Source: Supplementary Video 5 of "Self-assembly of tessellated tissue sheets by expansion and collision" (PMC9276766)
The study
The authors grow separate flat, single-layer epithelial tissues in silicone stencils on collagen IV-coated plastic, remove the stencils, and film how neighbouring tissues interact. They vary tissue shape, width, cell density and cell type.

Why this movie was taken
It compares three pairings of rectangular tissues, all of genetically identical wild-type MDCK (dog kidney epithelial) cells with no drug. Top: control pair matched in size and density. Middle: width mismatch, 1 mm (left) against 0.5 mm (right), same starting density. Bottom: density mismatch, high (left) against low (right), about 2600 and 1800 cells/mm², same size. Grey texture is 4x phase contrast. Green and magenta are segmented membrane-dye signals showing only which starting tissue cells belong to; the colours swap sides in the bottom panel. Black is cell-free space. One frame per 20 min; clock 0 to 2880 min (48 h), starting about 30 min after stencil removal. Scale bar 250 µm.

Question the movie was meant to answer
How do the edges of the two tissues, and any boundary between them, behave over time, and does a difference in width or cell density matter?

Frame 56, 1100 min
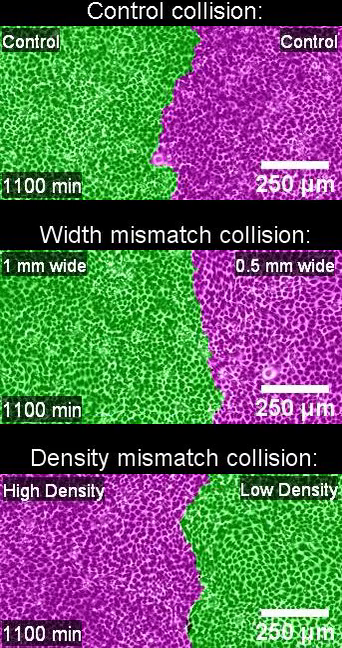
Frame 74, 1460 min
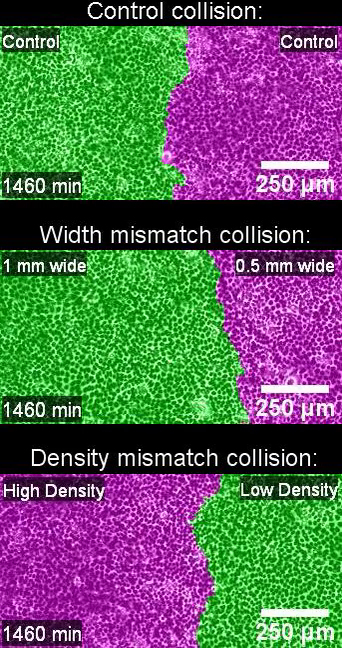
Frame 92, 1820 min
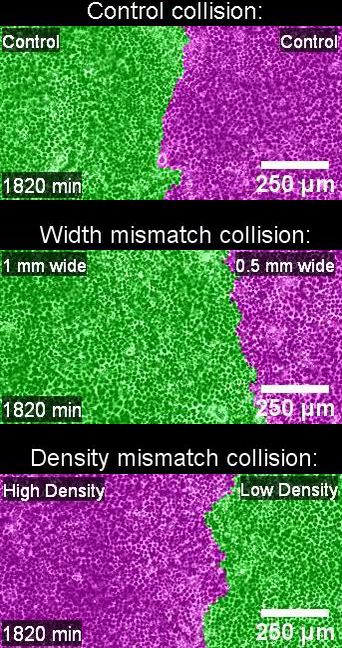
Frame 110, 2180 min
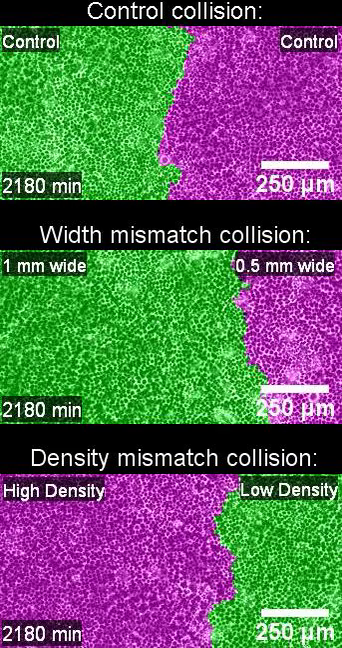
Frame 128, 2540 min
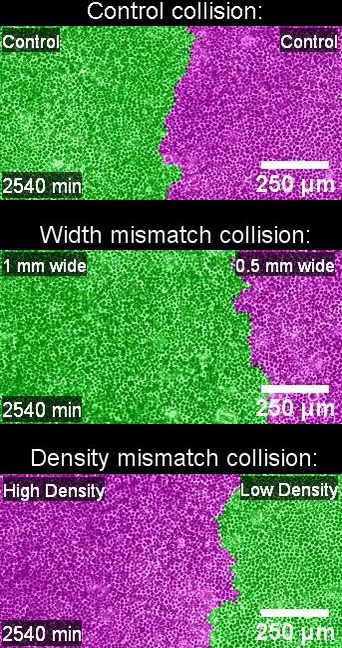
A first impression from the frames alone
Mismatched boundaries roughen while they drift; the matched boundary does not. Seen: the 1 mm/0.5 mm interface is a nearly straight slanted line around frames 62-66. It then becomes scalloped and hooked by frames 91-110 and stays so. The density boundary changes from a smooth wave (frame 58) to a bulge with a sharp step. The control keeps its one notch without comparable roughening. Established: interfacial tension should smooth a boundary. Identical cells are expected to have little such tension across it. Inference: an epithelium displacing a less crowded copy of itself may have an unstable front, in which denser cells yield locally where the partner is weaker. Alternatives are random divisions with no restoring tension, or the label mask degrading with time. The quieter control argues against the alternatives but does not exclude them, since it is a single pair.

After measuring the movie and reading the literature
Jagged seams between cell sheets not explained by drift
The border between merging sheets of identical cells became clearly more jagged in 2 of 6 drifting pairs, but it also did so in 1 of 2 matched pairs that did not drift, and the fastest-drifting pair stayed smooth, so an unstable advancing front is not shown and ordinary uneven cell flow is the likelier cause.

When two sheets of the same MDCK cells meet they form a seam. The first reader saw seams between mismatched sheets turn jagged while drifting, and suggested an unstable displacing front.

What was not tested comes first. Nothing here separates what drives the bending, and the paper's replicates are not in the movies. One test of my own reading came out against it in 2 of 8 panels.

The jagging is real in the width pair: departure from a straight line rises from 6 to 22 µm and the length ratio from 1.02 to 1.35 between frames 62 and 142. The density pair changes little, the control not at all. Frame 62 is a low point, because seams first smooth after collision.

The rule does not hold across movies. Clear roughening appears in 2 of 6 untreated mismatched panels. The 2.5x pair drifts furthest, 246 µm, and stays smooth. In Video 2 a matched pair without net drift roughens from 50 to 92 µm, in raw fluorescence as in the mask; 3 of its 6 windows of 350 µm stay without a clear rise, so one quiet control of that size says little. Drift and roughening show no significant link over eight panels. Against this, length ratio and fine roughness rise at least slightly in 6 of 6 mismatched panels and not in the movie's control. A weak local effect of mismatch therefore stays possible.

Is the seam special? The grey cell texture, without dye, carries the frame-62 seam to a median 3-8 µm of its final place in 8 of 8 panels. That shows real cell movement, not dye loss, but would hold for any cause. The sharper test placed exact copies of the seam at least 190 µm away inside the sheets. Carried by the same flow, 29 of 45 ended at least as wavy as the carried seam: all copies in the control and width pairs, most in 2.0x, 2.5x and blebbistatin, half in the density pair. In the 1.5x pair none did and in the untreated Video 7 pair 1 of 6. So uneven flow throughout the sheet is enough in most panels, including the width pair by rms, but not in 1.5x, one of the two that roughen clearly. In the width pair only 1 of 5 copies reaches the real seam's length ratio.

The paper plots mean seam displacement and reports that matched rectangle seams are rough at steady state, about 75 µm. I found no time course and no matched-mismatched comparison. Roughness of free cell fronts (PMC8065107) and fingering theory for unlike tissues (PMC6304124) are known. The observation is partly right, the instability is unsupported, and uneven flow is my best explanation at about 60%.

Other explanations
(a) Unstable displacing front (first reader). For: 2 of 6 mismatched panels roughen clearly; length ratio and fine roughness rise in 6 of 6; in 1.5x the seam ends wavier than 6 of 6 copies; correlation of drift with roughening mostly positive. Against: no significant correlation over 8 panels at any of five baselines (rho -0.02 to 0.62, p 0.10 to 0.96; low power); 2.5x smooth at 246 µm drift; Video 2 roughens without drift; in the width panel roughness still rises after frame 110, when drift is nearly over. About 15%, as a local or partial contribution. 
(b) Stretching or shortening of existing bends. For: 1.5x has Eyy -0.13 (shortening along the seam) and started with the deep notch that later sharpened. Against: strains are small (Exx -0.06 to 0.15, Eyy -0.13 to 0.14 in the rougher panels), and 2.0x has similar Eyy (-0.12) without rms growth. About 10%. 
(c) Mask degrading as dye dilutes. For: dye dilution is stated in Methods. Against: dye-free advection; raw fluorescence equals mask in Video 2. About 5% for the main effect, possible for one-cell teeth. 
(d) Low baseline plus short field of view. For: frame 62 is a minimum; half the 350 µm windows of a roughening matched seam stay flat, so a quiet control is uninformative. Against: does not explain 1.02 to 1.35. About 10% as sole cause of the contrast.

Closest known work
Nearest: PMC9276766 (source, opened): steady-state roughness of matched seams and mean drift of mismatched ones. Left as new: the time course, and the finding that roughening in these movies does not follow mismatch or drift. PMC8065107 (opened, passages): roughness of Rat1 fronts growing into free space changes with time and with drugs; free front, not a seam. PMC6304124 (opened, passages): theory of fingering where an active growing tissue invades a passive one; unlike tissues, no such experiment. PMC7757824 (opened, passages): simulation and topological analysis of rough seams between Ras-modified and normal cells; unlike cells. PMC9964186 (opened, passages): cellular Potts invasion model; cites front roughening. PMC13687236 (not opened, abstract): fingering between growing and non-growing populations. The literature search covered only open PubMed Central titles and abstracts.

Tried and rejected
Per-row colour count failed at scale bars and labels; replaced by a filled mask and label-free rows. Drift versus roughness: no significant link, eight panels, low power. Affine strain: too small as main cause. Mask degradation: rejected as main cause. Straight virtual lines were an unfair comparison because the real seam is not straight; repeated with shifted copies of the seam, which lowered my confidence. My earlier claim that the seam behaves as a passive line is narrowed: reproducing the seam by the cell flow is expected for any cell boundary and cannot show passivity. Blebbistatin: straight lines stay at 3.4-5.5 µm rms, but one pair only, with little drift too. Video 1 too coarse; MOESM13 was a tessellation; Video 2 not flow-tracked (10.9 µm pixels).

